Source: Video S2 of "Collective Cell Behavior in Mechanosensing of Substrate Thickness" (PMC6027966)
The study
The authors grow human osteosarcoma cells (MG63 line) on soft polyacrylamide hydrogels of different thicknesses bonded to rigid glass. They use time-lapse microscopy to follow the shape of single cells and of colonies, and how the gel beneath them deforms, and test whether these depend on gel thickness.

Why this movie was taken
It is part of the time-lapse description of colonies on thin gels. MG63 cells, with no drug treatment mentioned, sit on a fibronectin-coated gel that is thin (about 20 µm) and soft (about 1 kPa). Cells were seeded sparsely so that small colonies could form from single cells; 0 h on the printed clock is 2 days after plating. Single panel, phase contrast, greyscale, no fluorescent marker shown; the methods give a 10× objective and one image every 18 min. The clock runs from 0 to 60 h. Scale bar 100 µm.

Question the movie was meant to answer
How do the cells of one colony on a thin, soft gel change in shape, number and position relative to one another over time?

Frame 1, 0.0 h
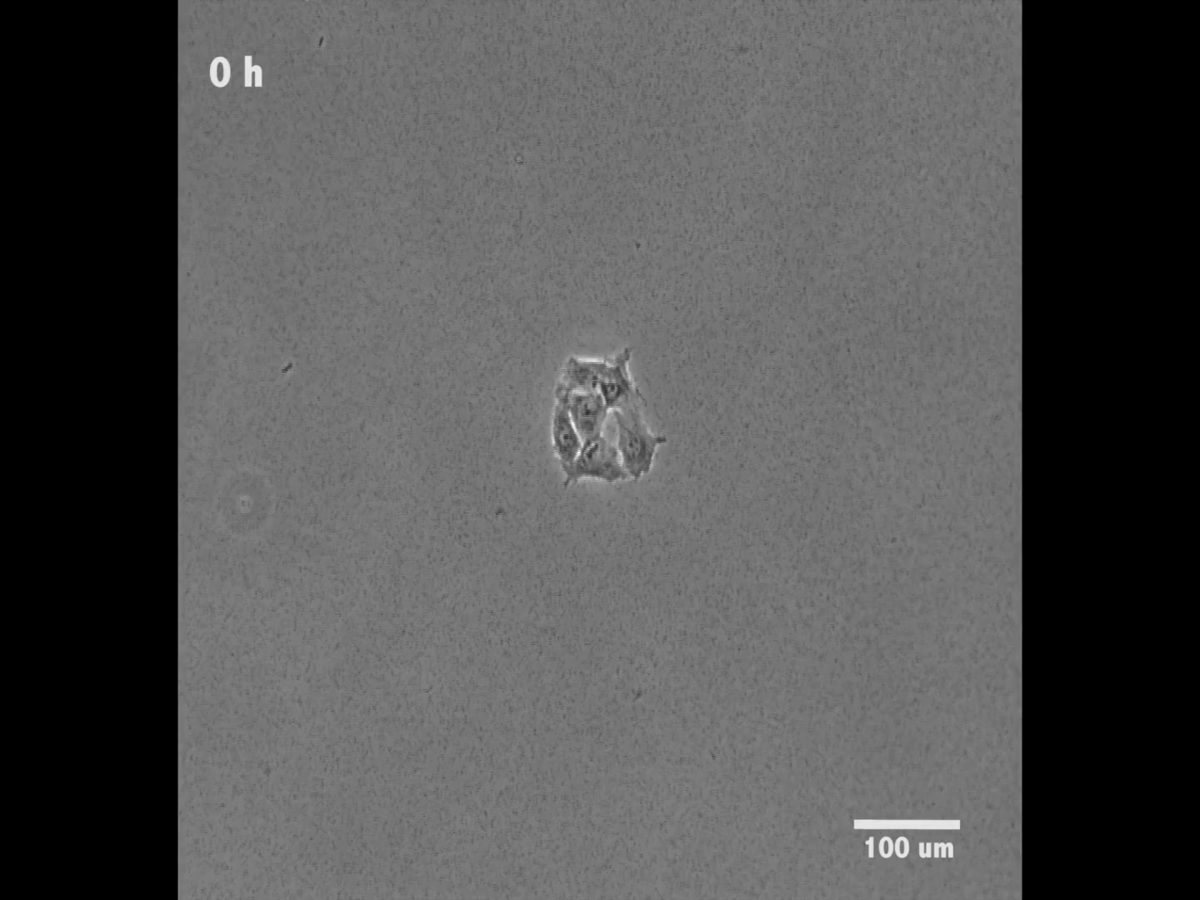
These MG63 osteosarcoma cells live by pulling on what they hold. Integrins bind the fibronectin coat, actomyosin contracts against those adhesions, and the resistance felt there feeds back on spreading, contractility and migration. A 1 kPa gel yields easily, but at about 20 µm thick it is bonded to glass that limits how far it can shear, so cells may sense it as stiffer than a deep gel. A colony pulling together should deform gel over a longer range than one cell can, and so might feel the glass from further away. The movie follows what such a colony does as it grows, divides and rearranges.

Two days after plating, about six cells form an isolated colony roughly 110 by 130 µm, probably mostly descendants of one founder, though early meetings between neighbours can't be excluded. They are well spread rather than balled up: flat, phase-dark bodies show nuclei with nucleoli, and none is rounded for mitosis. Short protrusions grip the gel at the outer corners, and the fairly straight edges between them suggest a periphery under tension. Bright clefts and a small apparent gap inside show that cell–cell contact is incomplete, as expected of mesenchymal-like cells rather than a sealed epithelium.

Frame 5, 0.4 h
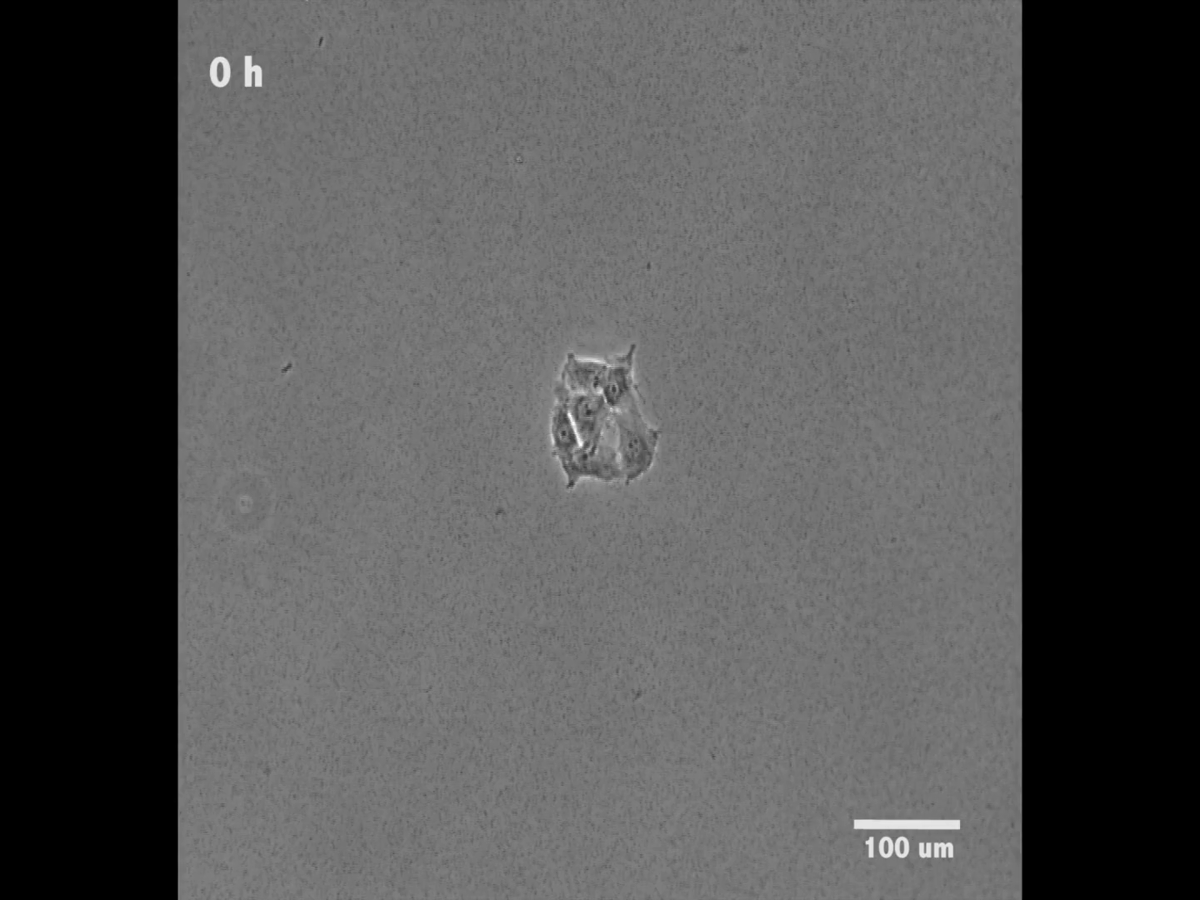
The colony is renewing its grip at the edge while its cells keep their places, so over what is effectively one 18-minute imaging step the change is in protrusions rather than migration. The upper right cell extends its corner process into a longer, thinner spike, while the cell on the right flank draws its side process in to a stub. Actin assembly probably drives the extension, and adhesion release with actomyosin contraction the withdrawal; the pull on the gel is not measured here.

Inside, the cleft beside the left-flank cell becomes brighter and more continuous, whereas the one between the bottom and right cells fades. The cells may be loosening one contact and tightening another, although thicker or flatter edges would alter phase contrast similarly. Such labile contacts fit the mesenchymal-like behaviour noted earlier. About six cells remain, with no rounding or division, and the colony keeps nearly the same footprint.

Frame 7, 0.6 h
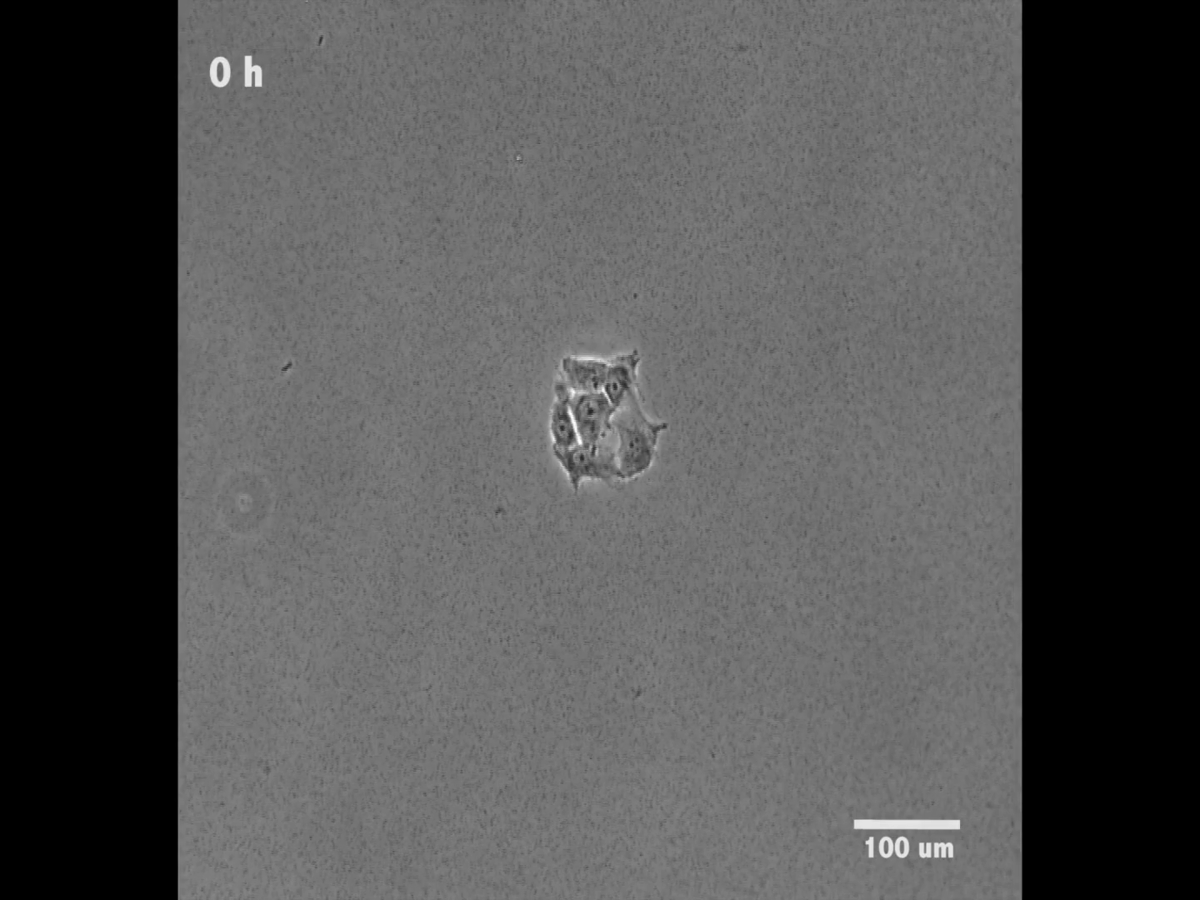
The edge cells are reversing some of their recent moves, which suggests they are testing the gel with short-lived grips rather than setting off in one direction. The right-flank cell, which had drawn its side process in, now pushes it back out by roughly 10 µm. The upper right cell's long spike shortens into a broader, blunt tip, and the small spikes at the upper left and lower right corners are largely withdrawn. Actin-driven extension and adhesion turnover under actomyosin pull probably account for both directions. The edge between the two right-hand cells curves further inward, as a contractile margin held between two anchors would.

Inside, the cleft beside the left-flank cell persists, so that separation outlasts a single frame. A second one sharpens between the upper right cell and its inner neighbours, perhaps as their borders thicken or pull apart. The cells keep their neighbours, and none rounds up to divide.

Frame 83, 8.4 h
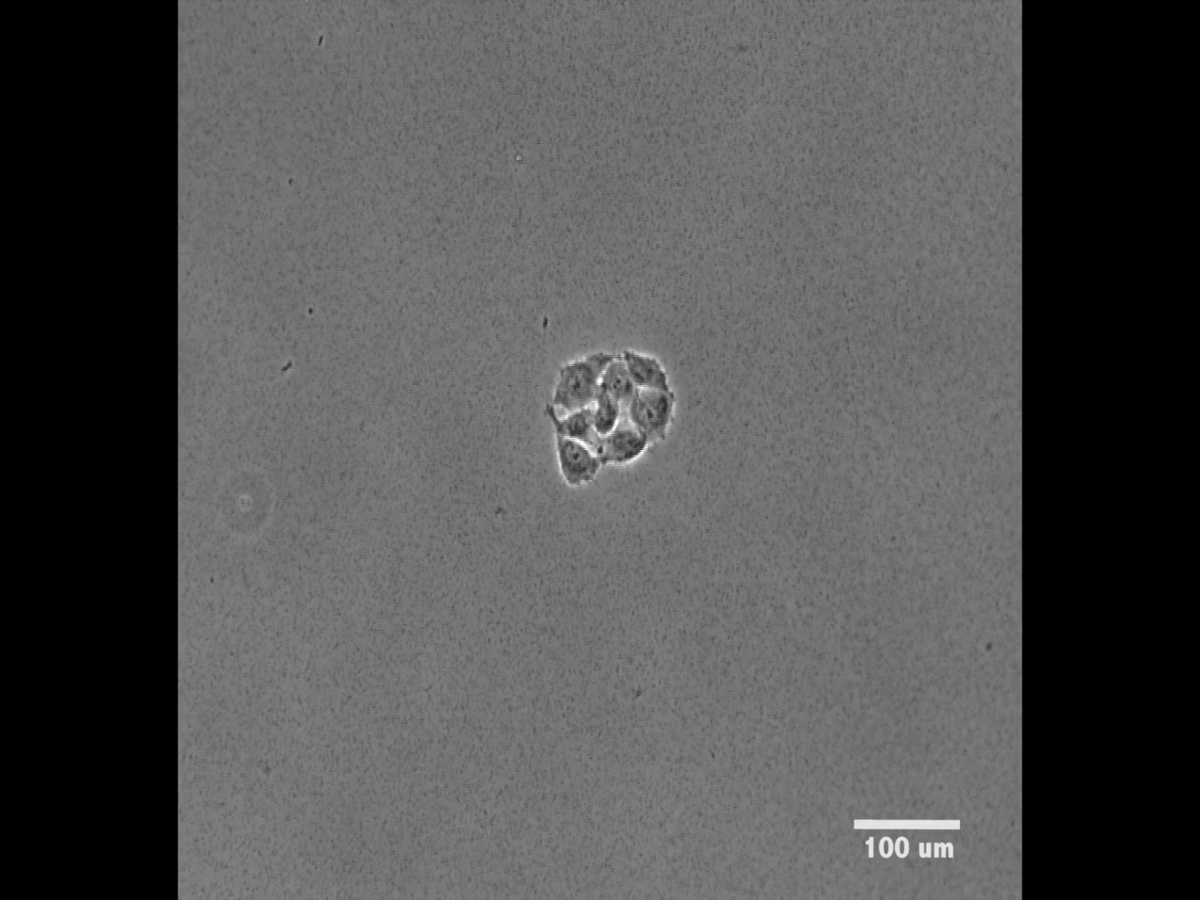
The colony is now growing by division and reshuffling its members, going from about six cells to eight. The top cell rounds up for mitosis at about 4.5 h and has left two flattened daughters by 5.8 h. The central cell is round at 7.0 h, and two small neighbouring cells occupy its place by 8.4 h. Rounding in mitosis typically combines adhesion loosening with cortical actomyosin tension and swelling, and the daughters then respread.

Contacts between neighbours change just as readily. By 3.2 h the bottom and right cells part, opening the internal gap to the outside, yet by 8.4 h the lower cells have moved back together and nearly closed the ring. The left-flank cell meanwhile climbs to the upper left, while the top daughters and the former upper right cell shift clockwise. Migration and crowding by new daughters could both contribute. Despite two divisions, the footprint barely grows and its outline becomes rounder, so cells are packing more tightly; sustained cohesion or contractility may be holding them together.

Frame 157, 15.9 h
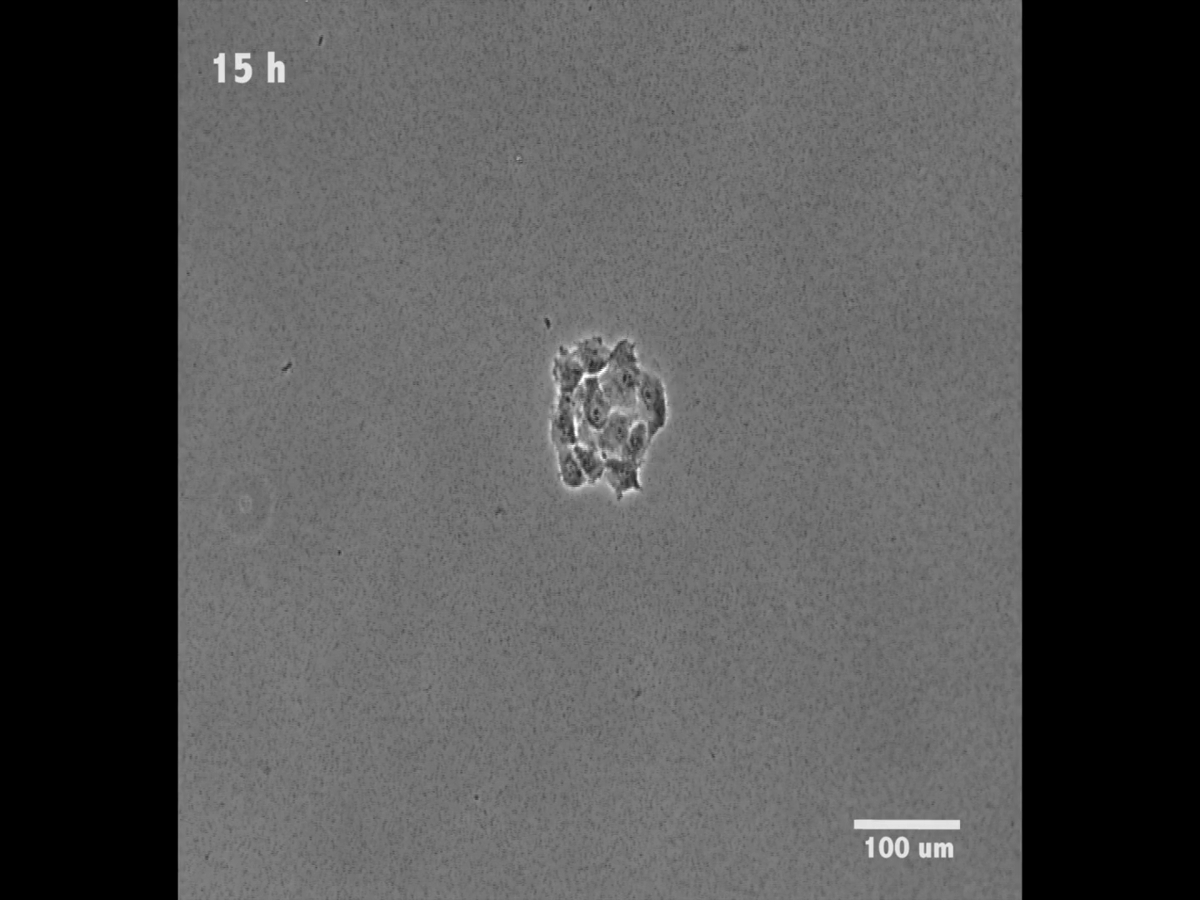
The colony is going through a burst of divisions that takes it from eight to about twelve cells, three of them almost together. The bottom cell is round at 10.4–10.9 h, and at 11.3 h the upper-left cell and a right-flank cell are spheres as well; each has left a pair of small cells by about 12 h. The lower-left cell rounds at 13.3 h, and a pair occupies its corner by 14.8 h. Doubling from six cells in under 15 h suggests that most were at similar cell-cycle stages, as relatives descended from one founder might be.

The round outline at 8.4 h proves temporary. Notches open on the left and lower right by 9.6–12.1 h, then close by about 13.4 h as cells move and respread. Contacts evidently break and re-form without anyone leaving. The colony lengthens to about 150 µm but narrows slightly; its area grows only about 10–15% while its cell number grows by half, so each cell covers less gel. Small size after division, or a preference for neighbours over soft gel, could explain this.

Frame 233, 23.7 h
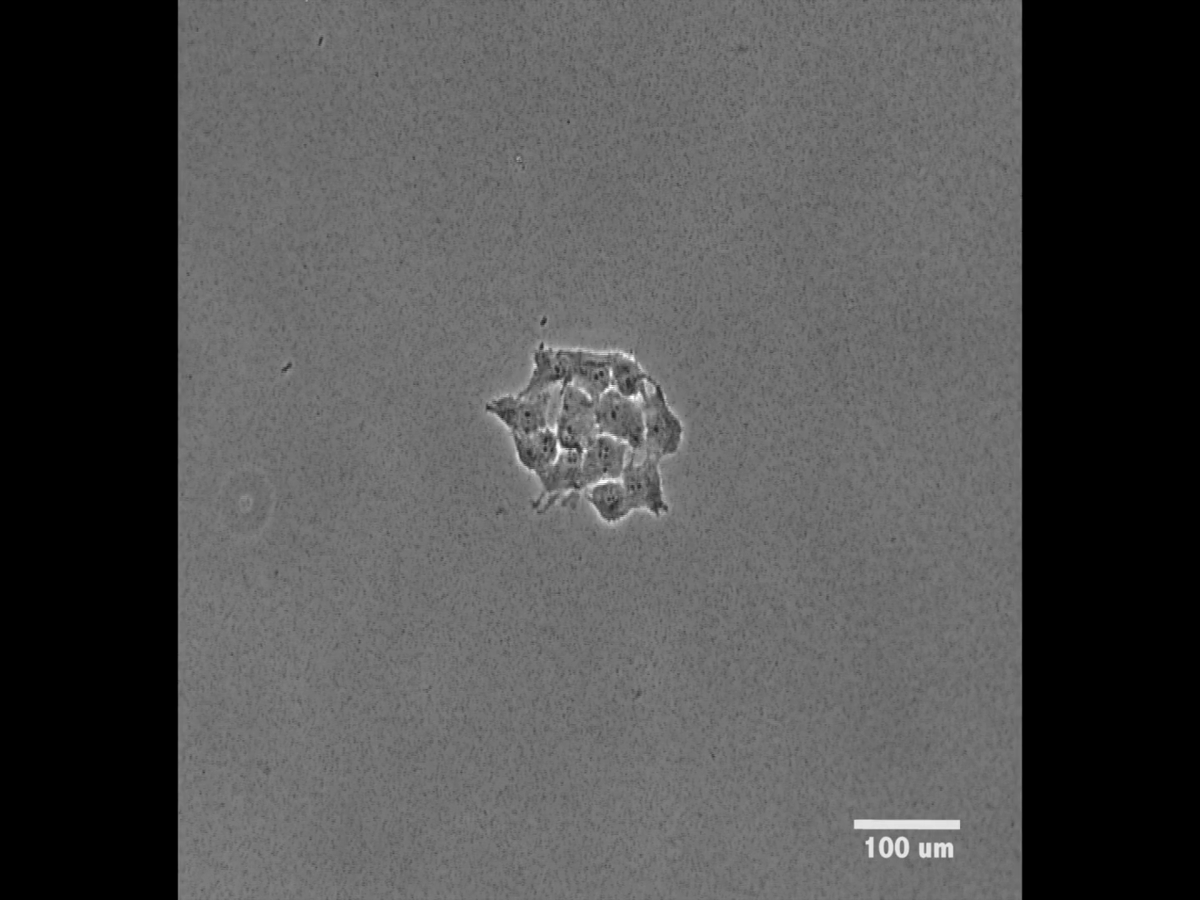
The colony is now expanding mainly because its cells spread, not because they divide. It still has about 12 or 13 cells and none is rounded for mitosis in the frames examined, although a brief division could be missed. It widens steadily from about 110 to 180 µm, counting the pointed left-hand cell, while its length stays near 150–160 µm. Individual cells look larger and flatter, with clear nuclei and nucleoli. This favours small size after division over a lasting preference for neighbours as the reason they covered so little gel at 15.9 h, and a shared interphase would fit related cells.

Edge cells lead the widening. The left margin bows inward at 19.8 h, fills with cells by 21.1 h, and then sends out a pointed process. The top margin becomes straight between its corner anchors, probably under actomyosin tension. Thin strands at the lower left may be retraction fibres. Inside, clefts shift but neighbours stay together, so spreading has not become dispersal.

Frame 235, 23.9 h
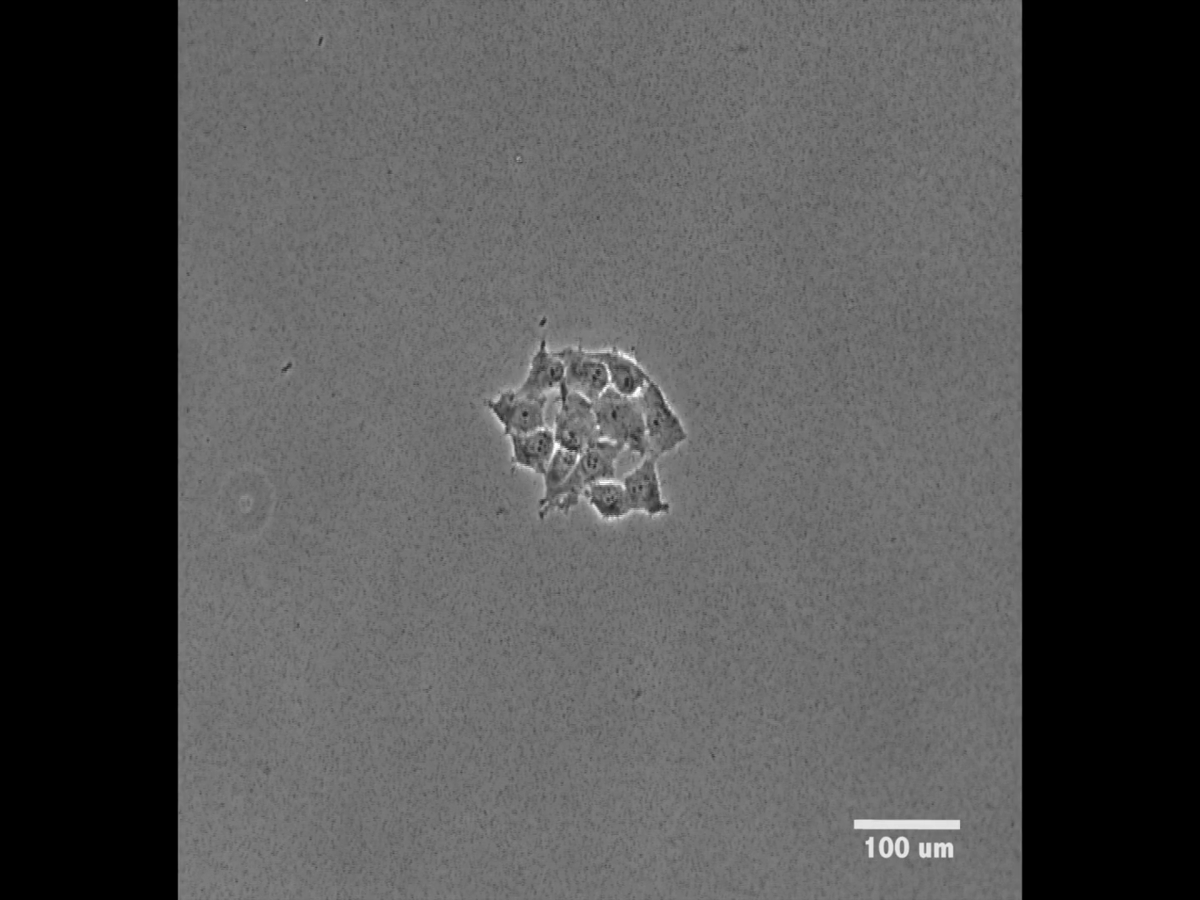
The colony is redistributing its contacts without moving as a whole, again over effectively one 18-minute step. The right-flank cell changes most: its rounded bulge becomes a triangle ending in a sharp outer corner, with a straight edge running up to its upper neighbour. The clefts along its inner side largely close, while an oval gap opens below it, between the lower central and lower right cells. Protrusion at the new corner, with actomyosin tension between anchors, could pull one border together and another apart.

Fine spikes now stud the top margin, and the upper left corner spike lengthens, so that edge is not just a taut cable between corners but also reaches outward. At the lower left, the cell margin becomes ragged and covers part of the strand area, so some strands may be active protrusions or reused footholds rather than purely retraction fibres. About 12 cells remain in the same neighbourhood, flat with clear nucleoli and none rounded for mitosis.

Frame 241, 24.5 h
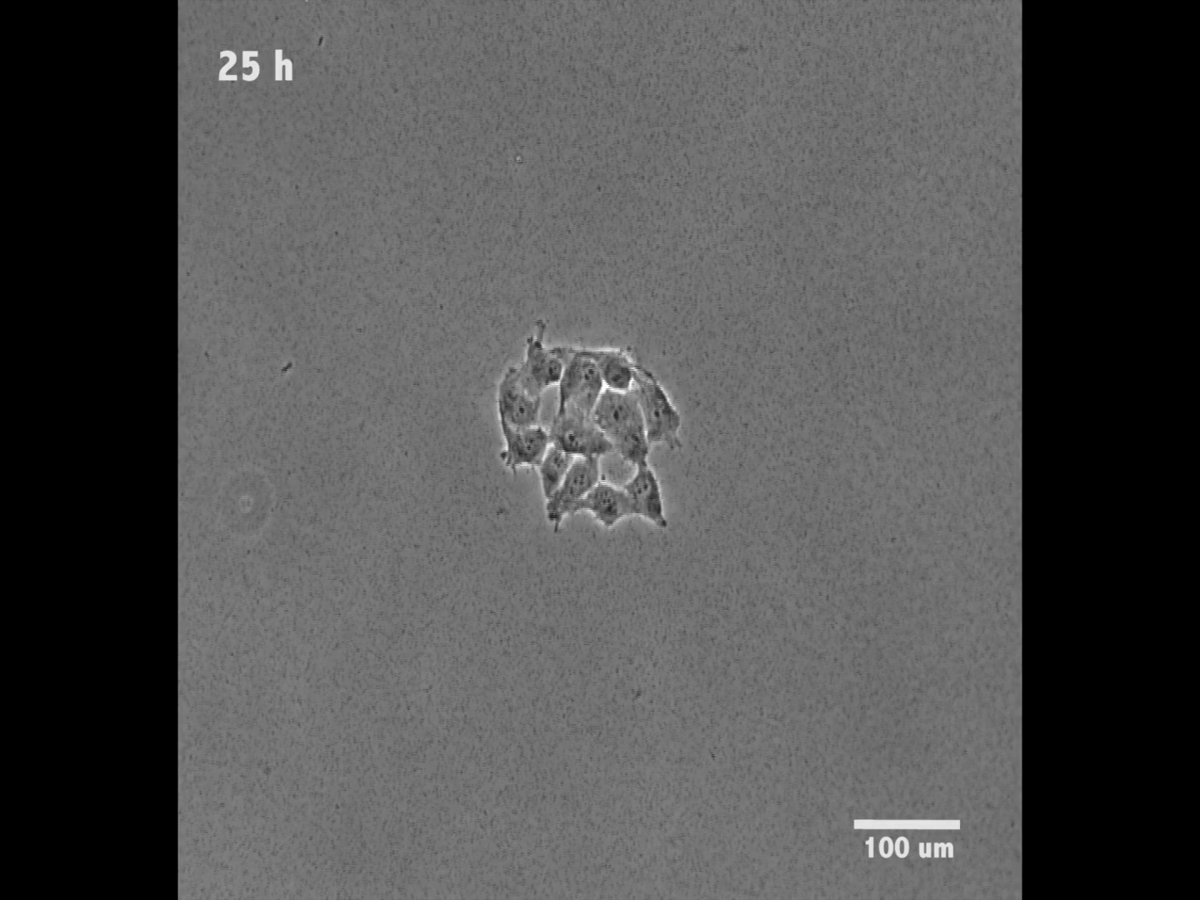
The colony is withdrawing its boldest side protrusions and tightening into a more open network, without losing neighbours, over about two imaging steps (the printed clock now reads 25 h). The left-hand cell pulls in its pointed process first, and its flank then becomes a smooth edge running down to the cell below. The right-flank cell's sharp corner turns blunt, then puts out short spikes, so that outpost was brief. Width falls from roughly 185 to 170 µm, pausing the earlier widening; adhesion release and actomyosin contraction probably drive the withdrawal.

Inside, cells part over part of their borders but stay joined at corners. The gap above the lower cells becomes larger and rounder, and the upper left one also opens. The bottom cell loses its bright, bulging outline and flattens, with inward-curving margins linking it to both neighbours. Such arcs suggest tension between anchored points, though the force is not measured. The ragged lower left margin gathers into one tapered foot. About 12–13 cells remain, none rounded for mitosis.

